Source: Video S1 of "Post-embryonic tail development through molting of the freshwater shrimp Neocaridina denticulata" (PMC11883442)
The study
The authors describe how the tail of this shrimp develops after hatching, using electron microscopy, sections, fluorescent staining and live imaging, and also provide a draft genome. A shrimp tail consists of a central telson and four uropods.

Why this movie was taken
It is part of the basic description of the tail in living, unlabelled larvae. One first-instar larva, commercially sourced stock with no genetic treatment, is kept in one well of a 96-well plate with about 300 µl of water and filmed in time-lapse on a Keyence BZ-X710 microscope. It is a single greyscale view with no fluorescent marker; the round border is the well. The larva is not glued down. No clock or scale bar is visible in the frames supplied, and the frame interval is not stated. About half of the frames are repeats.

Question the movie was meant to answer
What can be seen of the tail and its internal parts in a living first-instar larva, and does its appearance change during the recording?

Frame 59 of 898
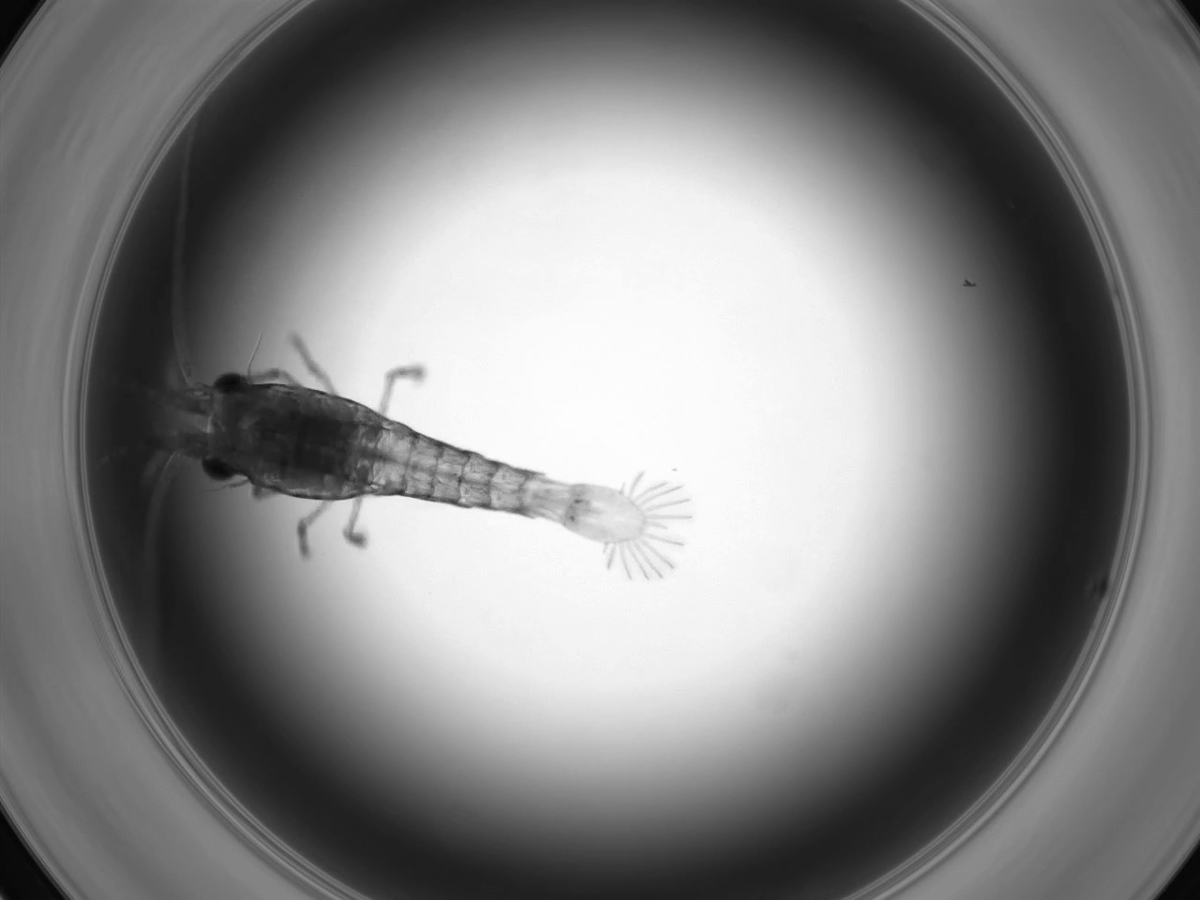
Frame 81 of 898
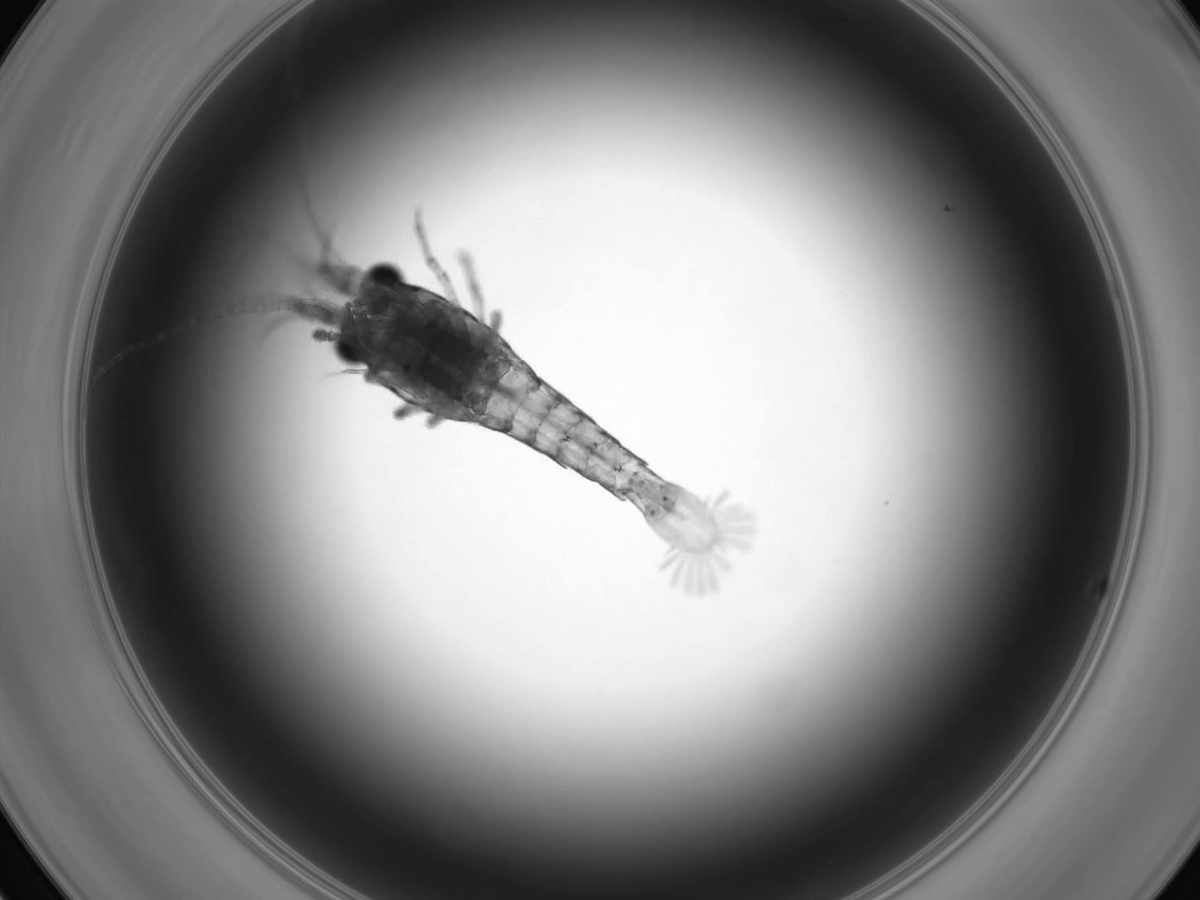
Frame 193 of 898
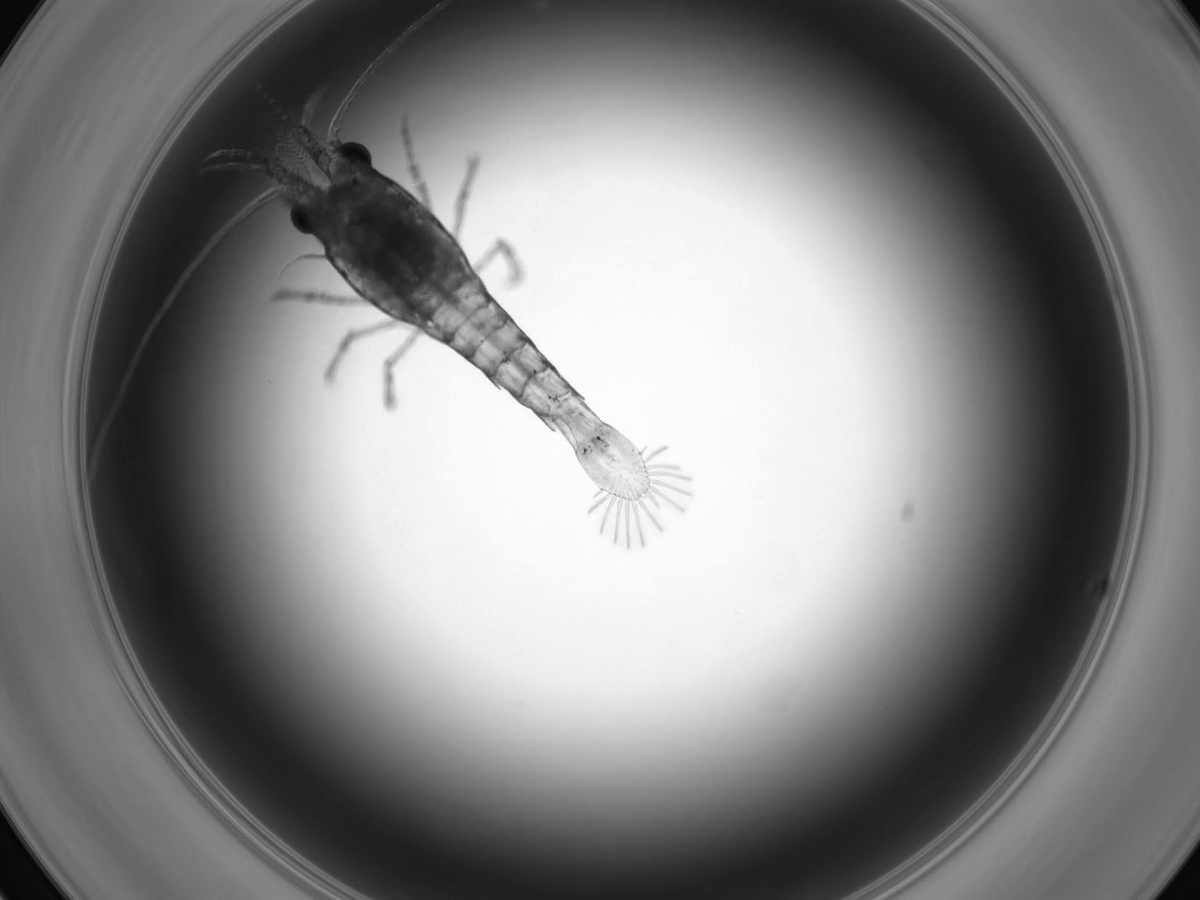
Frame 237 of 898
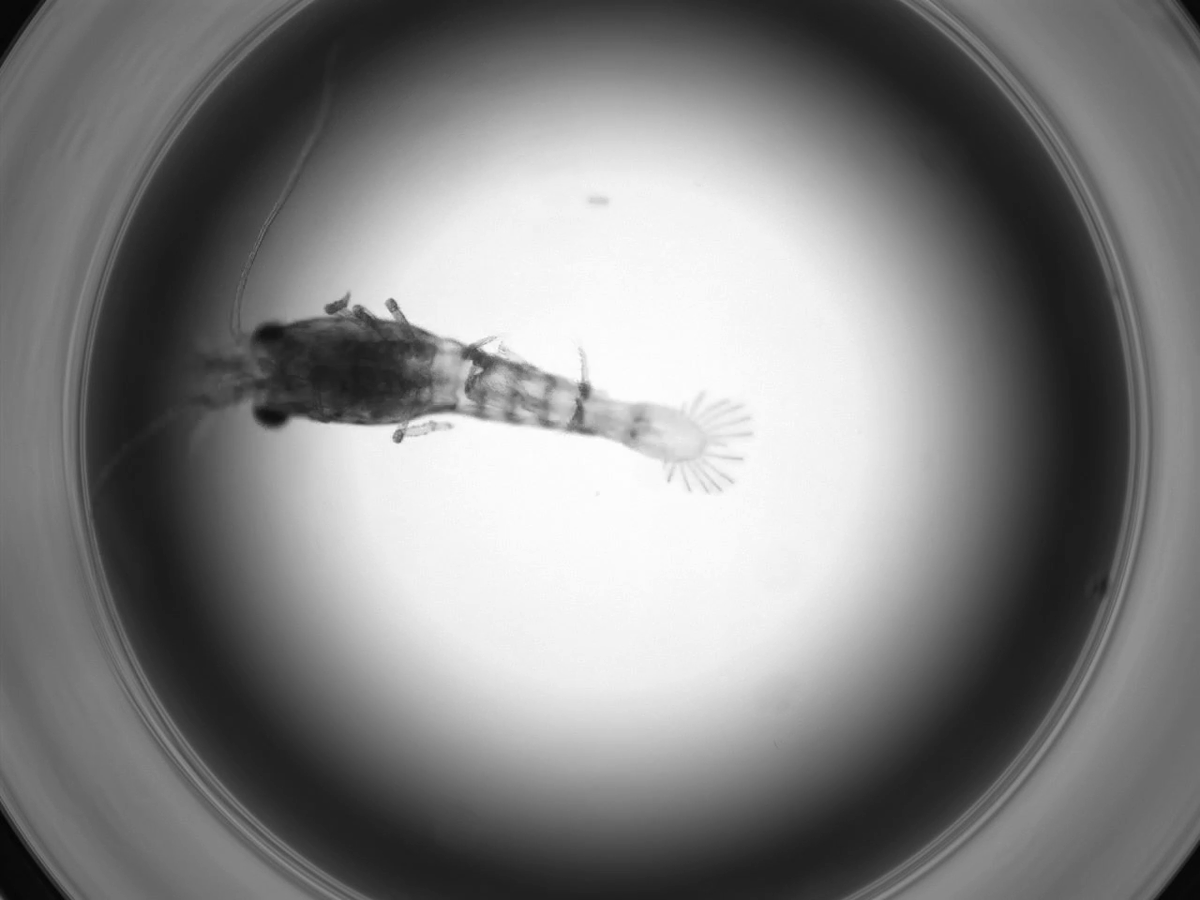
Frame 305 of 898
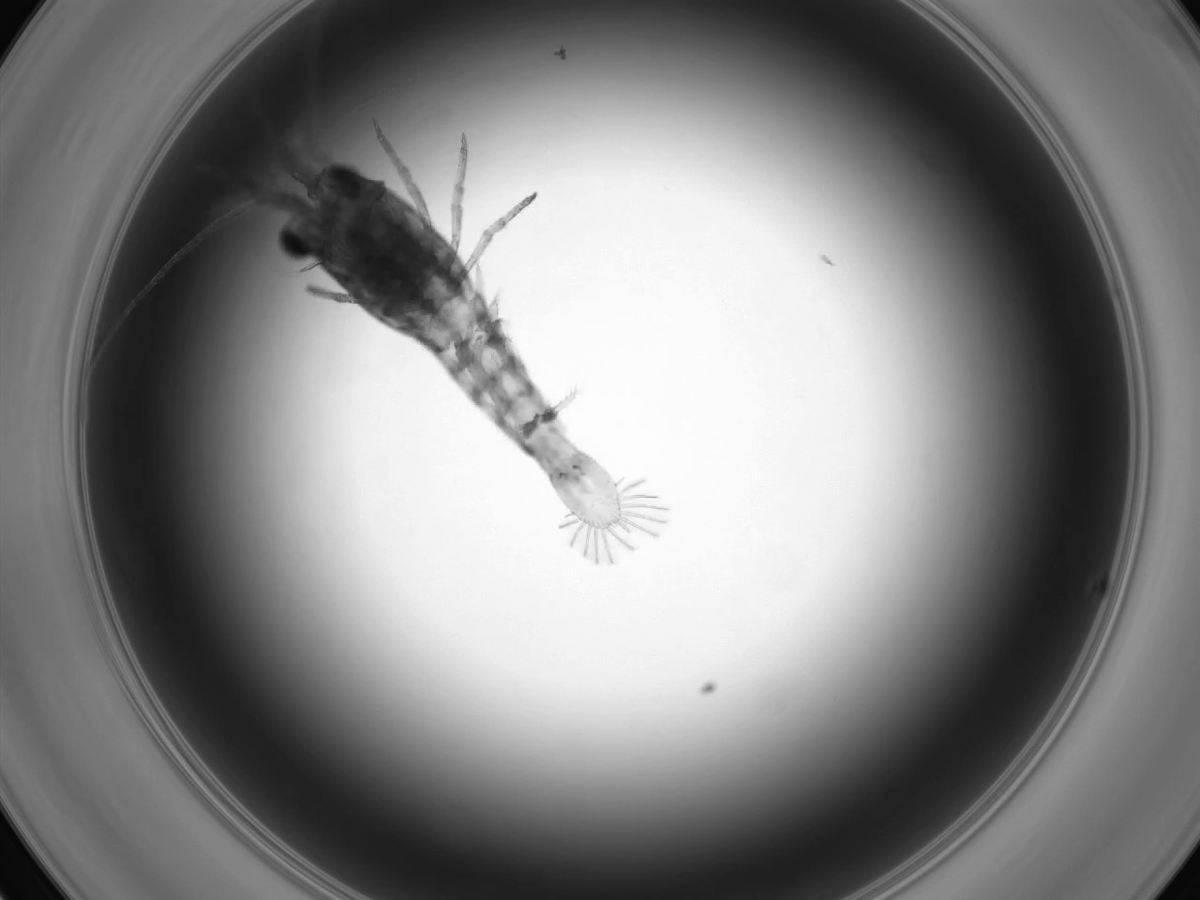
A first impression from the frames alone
The larva mostly shows its limbs on the same body flank, suggesting a consistent roll bias or left-right pleopod asymmetry. Seen: while the larva heads toward its first wall, the one-sided pleopod views (231, 237, 305, 410, 431, 436, 461, 483, 533, 589) all show limbs on the flank clockwise from the heading on screen. After it turns to the opposite heading (641, 679, 769, 773) and heads along the far rim (794), the exposed limbs are again on the clockwise flank. The image direction therefore reverses with the animal, so the bias is fixed to the body and is not an effect of oblique optics. Even in fairly level views (52, 154, 897) the rear pleopod often reaches farther on that flank. Level views with both sides out (77, 180, 359, 395, 845) show that the other side has limbs. Frame 743 is a possible exception, with legs on the other side. The notes treated each roll as an isolated event and did not compare flanks. Inference: the animal may have a habitual roll, unequal stroke amplitude, or a shorter or damaged pleopod on one side. The pattern rests on sparse stills of one larva.

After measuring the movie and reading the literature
Young shrimp usually leans to one side
In one newly hatched shrimp, the swimming legs showed on one particular side of the body in 75 of 85 one-sided views, but the wall influenced this, and the bias was not seen in the same animal after its moult.

Only one larva was filmed, so this concerns one animal. The tests that would make it a trait (other larvae, a mirrored camera, end-on filming) could not be run, and the one check across a moult came out against a lasting bias.

Within the first instar the observation holds. I turned 395 larva images head-up, shuffled and mirrored them, and judged which flank showed pleopods. It was the clockwise flank in 75 of 85 one-sided frames; 41 more showed both sides. An automatic silhouette agreed in 77 of 81. The bias turns with the animal: 44:9 heading left, 13:1 heading right, 11:0 after its return. A tilted camera or lamp would reverse.

Neighbouring frames are not independent. Counted as bouts it is 21 of 27, and sign-flip tests on blocks of 50 to 150 frame numbers give p=0.002 to 0.03. But merging bouts across longer gaps removes the excess, adding weak frames gives p=0.12, and the first half alone is only 9:5.

The stills missed seven opposite-side bouts. In those the other pleopods extend, and in 20 level both-sided views reach is balanced (6 against 9), so a short limb is unlikely. The eyes shift sideways with exposure, so the body itself rolls.

The wall matters. Limbs tend to show on the flank away from the well centre, and side also goes with recent turning. One of the reader's refutation tests is therefore partly met. Yet 15 of 16 bouts fall on the usual side when the body axis passes near the centre (cut-off chosen afterwards), and at 771-813 the same flank shows facing the centre. Wall and turning were not fitted jointly.

Video S2 shows the same animal later. Before the moult, one long episode exposes the same flank. After it, a shuffled score gives 10 frames against 8, in one bout against four: no sign of the earlier bias, and too few bouts to call a reversal. The lean may belong to the stage, to approaching ecdysis, or to chance persistence. The cause is untested, and anatomical left or right is unknown because mirroring is not stated.

The paper's text, Figs 1 and 4, graphical abstract and supplement text do not mention it. Sidedness is familiar elsewhere: ant turning partly hidden by walls, gannet roll. A remembered atyid shrimp study could not be opened. This is a modest single-animal case of a known kind.

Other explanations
1. Short or damaged pleopod: unlikely (5%). For: in all 41 both-sided frames rear reach leans clockwise (22 v 11, median +1.15 px). Against: in the 20 level ones it is balanced (6 v 9, median -0.7 px); anticlockwise bouts show extended pleopods; the eyes shift too. The level test is small.
2. Wall position or turning alone: about 15%. For: real effects; five of seven anticlockwise bouts are wall-linked (four with the centre 44-59 px to the exposed side; 625-629 along the rim). Against: 15 of 16 bouts near zero offset; same flank at 771-813 facing the centre. Wall and turning were not fitted jointly.
3. Optical tilt or parallax: under 5%. Tilt should reverse in body coordinates with heading; the eye-offset median is +3.5 heading left and +17.8 heading right. Parallax should vanish at zero offset; it could add to the offset slope.
4. Chance persistence in one animal: about 20-25%. For: long-gap bout counts not significant, early half 9:5, no bias after the moult. Against: block sign-flip p=0.002-0.03 and repeated returns to the same side.
5. Pre-moult lean ending in side-lying: possible contributor (25%, overlaps the main reading). For: stronger late, long pre-moult episode on the same flank, gone after the moult. Against: also the majority side early (9:5), though not significantly.
6. Unequal stroke amplitude: not testable at this frame rate.

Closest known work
Nearest opened: PMC4298197, ants with a leftward turning bias partly hidden by wall-following. Same: a side bias that shows once wall effects are separated. Differs: many insects, turning not roll.
PMC10480694 (opened): individual gannets with repeatable roll side and angle. Same: individual roll sidedness. Differs: 51 birds, diving.
PMC3247259 (opened): jaw laterality and hunting handedness in a fish. Same: individual sidedness. Differs: fish, tied to morphology.
PMC5634469 and PMC3531390 (abstract only): locust escape sidedness; C. elegans motor handedness.
Left as new: only that one first-instar shrimp showed a roll-side bias.
Lead from memory, not found or read: Takeuchi, Tobo and Hori 2008, Zoological Science, on abdominal asymmetry and behavioural laterality in atyid shrimps, I believe including Neocaridina. If so it is closer than any of these.

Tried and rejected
Automatic heading from body width flipped often; replaced by heading ranges checked by eye. The automatic silhouette score alone (31:17 above threshold 20, 8:0 above 40) was contaminated by walking legs; blind scoring is primary. Limb shortening rejected in level frames. Optical tilt rejected by heading. Wall and turning kept as modifiers. Frame 743 is end-on and unscorable. My first statement that the post-moult bias was 'reversed' came from selected, unblinded frames; the shuffled score gives 10:8 frames, so it is narrowed to 'not seen', though I had already seen some of those frames. Searches on shrimp roll, atyid laterality, pre-moult side-lying and statocyst righting found no match.

